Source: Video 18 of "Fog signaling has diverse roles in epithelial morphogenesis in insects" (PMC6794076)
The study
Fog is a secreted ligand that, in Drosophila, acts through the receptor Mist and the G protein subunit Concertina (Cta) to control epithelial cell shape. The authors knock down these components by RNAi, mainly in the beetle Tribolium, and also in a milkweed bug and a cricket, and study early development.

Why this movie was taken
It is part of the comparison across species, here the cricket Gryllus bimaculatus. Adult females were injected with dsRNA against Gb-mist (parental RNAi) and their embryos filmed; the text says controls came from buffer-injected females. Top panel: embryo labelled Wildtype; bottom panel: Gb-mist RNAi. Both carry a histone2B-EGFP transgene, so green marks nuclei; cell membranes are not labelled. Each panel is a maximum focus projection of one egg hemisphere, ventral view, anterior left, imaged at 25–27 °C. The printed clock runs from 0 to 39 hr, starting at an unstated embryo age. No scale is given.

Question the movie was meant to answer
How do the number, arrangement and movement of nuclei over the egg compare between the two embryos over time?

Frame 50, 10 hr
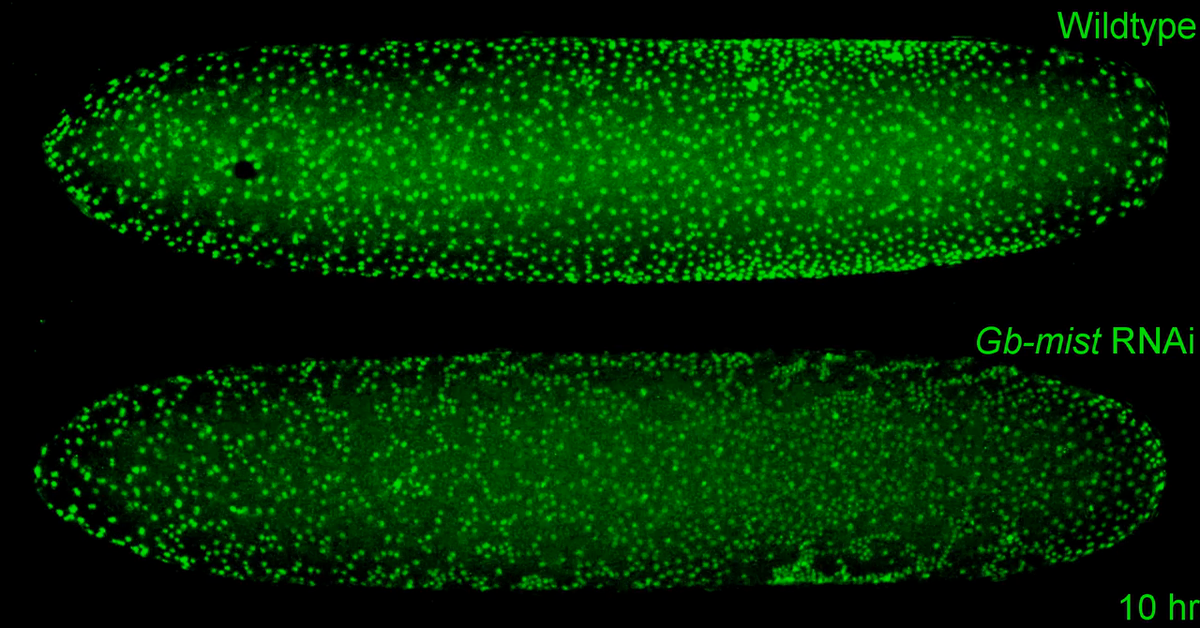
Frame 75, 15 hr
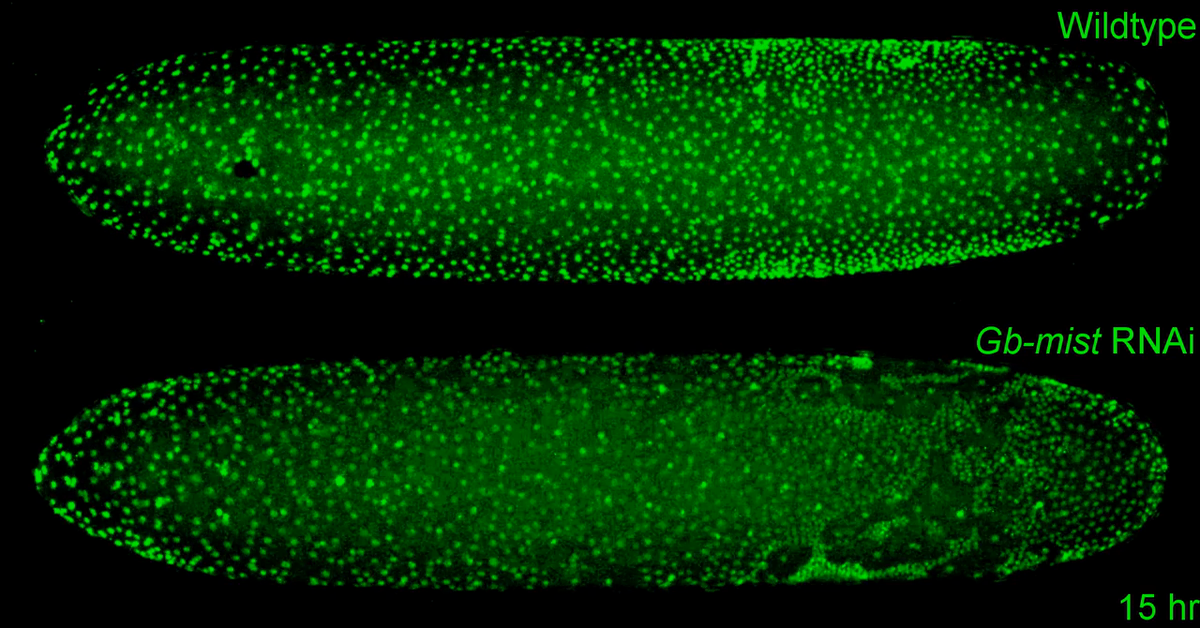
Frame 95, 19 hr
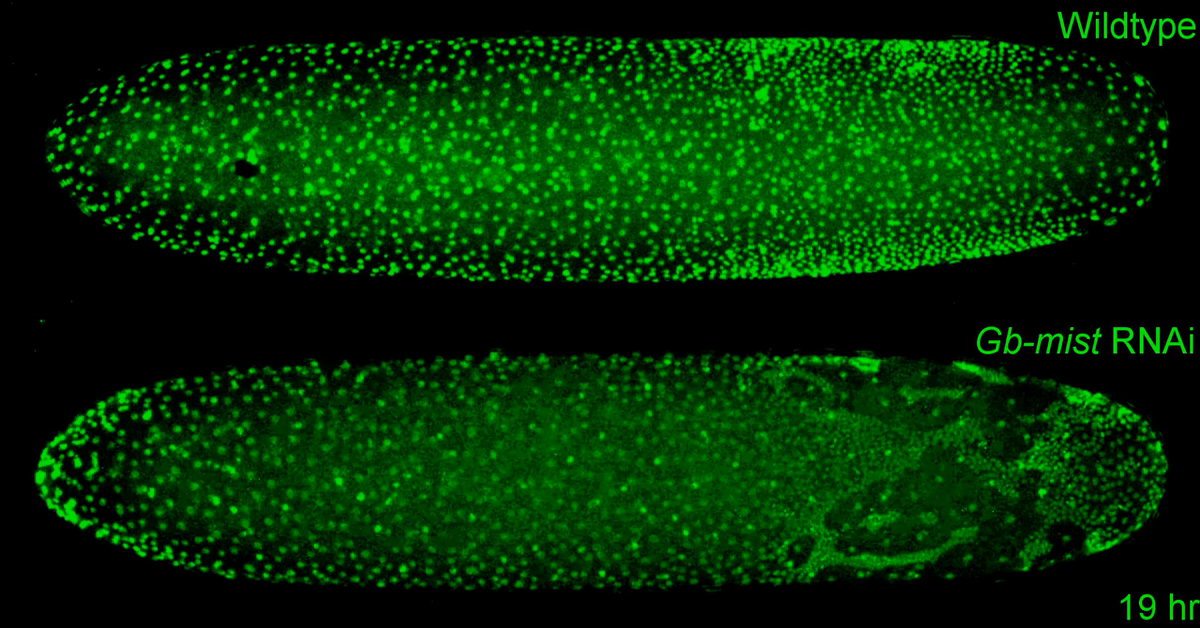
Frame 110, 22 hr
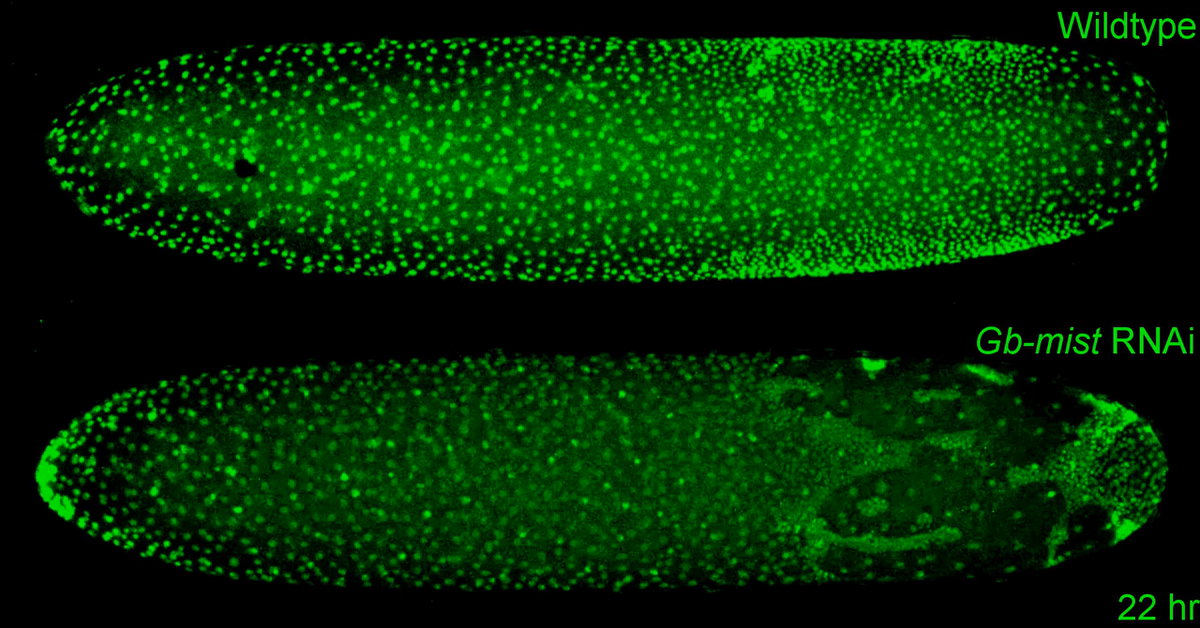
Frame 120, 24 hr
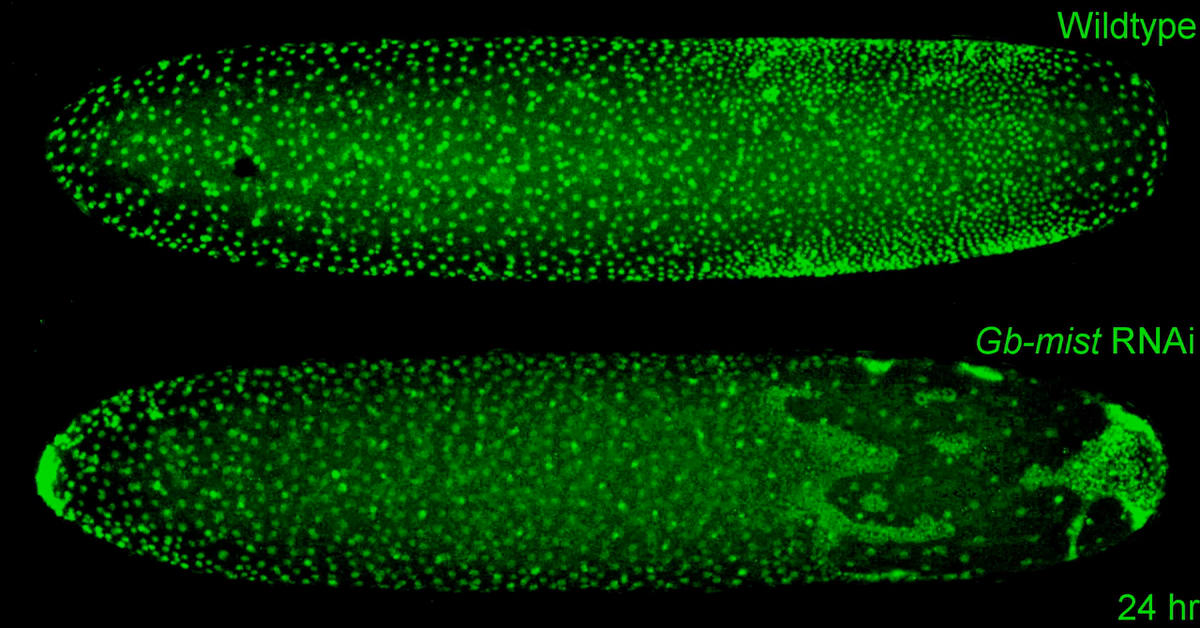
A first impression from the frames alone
A dense clump forms at the anterior pole, far from the torn region. Seen: knockdown anterior nuclei drift toward the pole from about 10 hr, crowd from 16-17 hr, and form a tight mass by 20-22 hr beside a thinned zone, which persists to 39 hr. The control's pole stays evenly populated. Compaction overlaps the loss of the last posterior bridges at 20-21 hr. Inference: this could be recoil of a sheet under tension once its posterior connection fails, or an independent local contraction, or dying cells collecting at the tip. Anterior tissue is future extraembryonic cover, so a defect here would not be limited to the germ rudiment.

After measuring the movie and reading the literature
Knockdown cricket embryo heaps nuclei at front
In the only cricket embryo filmed with reduced Mist (1 of 1), nuclei over the front third of the egg slide forward and form a lasting clump at the tip, mostly before the last visible tissue bridges at the rear are lost; why they move was not tested.

The limits come first. One Gb-mist embryo and one control were filmed in cricket, each from one side, with nuclei alone labelled. Repeat embryos, a second dsRNA, other views, cell-death staining and tension tests could not be examined. Cause and mechanism are therefore untested.

What is seen: in this embryo, 1 of 1, the anterior tip gains a dense clump that lasts to the end of filming; the control, 0 of 1, does not. Solid bright area rises from under 100 px before step 15 to 1346 px at step 21 and stays near 1400-2000 px. The outline and display range are steady.

The clump forms by transport. Nuclei begin to move forward at about 8-10 hr and reach 7-9 px/step at 12-17 hr, by two methods that agree in direction and timing but only loosely in size. The adjacent zone does not thin; counts there rise, and the fall lies further back.

The first reader suggested recoil when the posterior connection fails. The last visible bridges go at about 19-21 hr. Flow had peaked earlier, and the distinct forward wave that follows bridge loss fades before it reaches the tip. This argues against that final break as the main cause, although about half of the compaction overlaps it and tip flow continues until step 22. Earlier tears remain a serious rival. Their onset matches, and although flow generally falls off toward the visible tear, one strip moves forward over most of the front half at steps 14-16.

I favour, at about even odds, a torn blastoderm breaking into pieces that gather separately, with the anterior gathering some 4 hr before the posterior cap. Similar islands form in Tribolium knockdowns, but an anterior-pole patch occurs in only 1 of 14 distinct embryos. That is weak support for a pole-specific effect.

The paper reports holes in all 19 Gb-mist embryos. Its cricket figure panels crop out the anterior pole, and I found no mention of the clump in passages read. It does show that Tribolium serosa cells remain smaller toward the anterior after Tc-fog knockdown, and proposes that Fog signalling evens serosal spreading. What remains new is a timed forward flow and solid anterior clump in one cricket embryo. Whole-egg films of more Gb-mist and Gb-cta embryos with a membrane marker would be the deciding test.

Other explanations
1. Recoil after loss of the LAST visible bridges, about 7%. A separate forward wave does appear then: -8.8 px/step at x=550-600 (steps 20-22), -5.8 at x=300-350 (22-24), but -0.8 at x=100 and +0.5 at x=150. For it: compaction overlaps bridge loss, and the tip strip still moves -5.0 at x=70 in steps 18-22. Against: the flow began about 10 hr earlier and peaked earlier.
2. Recoil or slackening from EARLIER tears, about 25%. Onset matches the first ventral gap, by about 8-10 hr. Against: in steps 12-14 speed falls toward the visible tear. For: the broad upper-strip flow in steps 14-16; unseen dorsal or lateral tears.
3. Dying nuclei collecting at the tip, about 10%. Arriving nuclei look crowded, not fragmented. No death marker; clump contents are hidden and its signal slowly falls late.
4. Local proliferation, about 3%. Inflow seems enough by rough estimate.
5. Drift, focus or display, under 2%.
6. Off-target, mounting or ageing effect: not excluded by 1 embryo; cuts across all of these.

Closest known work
PMC6794076, the source, opened by passages and figures (5, 43): nearest. Same: anterior extraembryonic cells stay crowded after Fog-pathway loss in Tribolium (Fig 9), and torn blastoderms compact. Differs: there a graded failure to spread, at germband elongation; here nuclei actively converge into a solid cap, in a cricket, earlier. What is left as new is the flow, its timing and the clump in 1 cricket embryo.
PMC8051952, opened by passages: same cricket line. Gb-Toll1 knockdown condenses to a posterior cap; later its serosa detaches from both poles. Opposite direction and much later at the anterior.
PMC9259616, opened by passages: normal cricket nuclei move into open space and space out evenly. Earlier stage, no knockdown.
PMC4786423, abstract only: late beetle membrane rupture and withdrawal.
No searched abstract described this clump.

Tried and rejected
A check returned nothing; a check replaced it. Two overlapping layers of nuclei, suggested by crossing kymograph tracks: displacement histograms gave one dominant peak in most windows, but a second peak of 4.6 against 5.3 at x=150-240, step 17, is not cleanly excluded. Peak counts miss the clump because nuclei merge. Gap fraction mis-scores holes that contain sparse large nuclei. Bridge connectivity flickers. A check was cut off before the later control rows and has scattered contrary windows: +9.5 at x=130 (centre, 16-18), +4.0 and +5.5 at x=70 (lower, 12-14 and 16-18), and -13.5 at x=370 (lower, 18-20); I treat these as mismatches in crowded tissue, which was not proven. Mid-egg nuclei move back +4 to +5 px/step at steps 30-35 while the tip stays still, unexplained. My earlier statement that the beetle patch might be in two embryos was corrected to one.

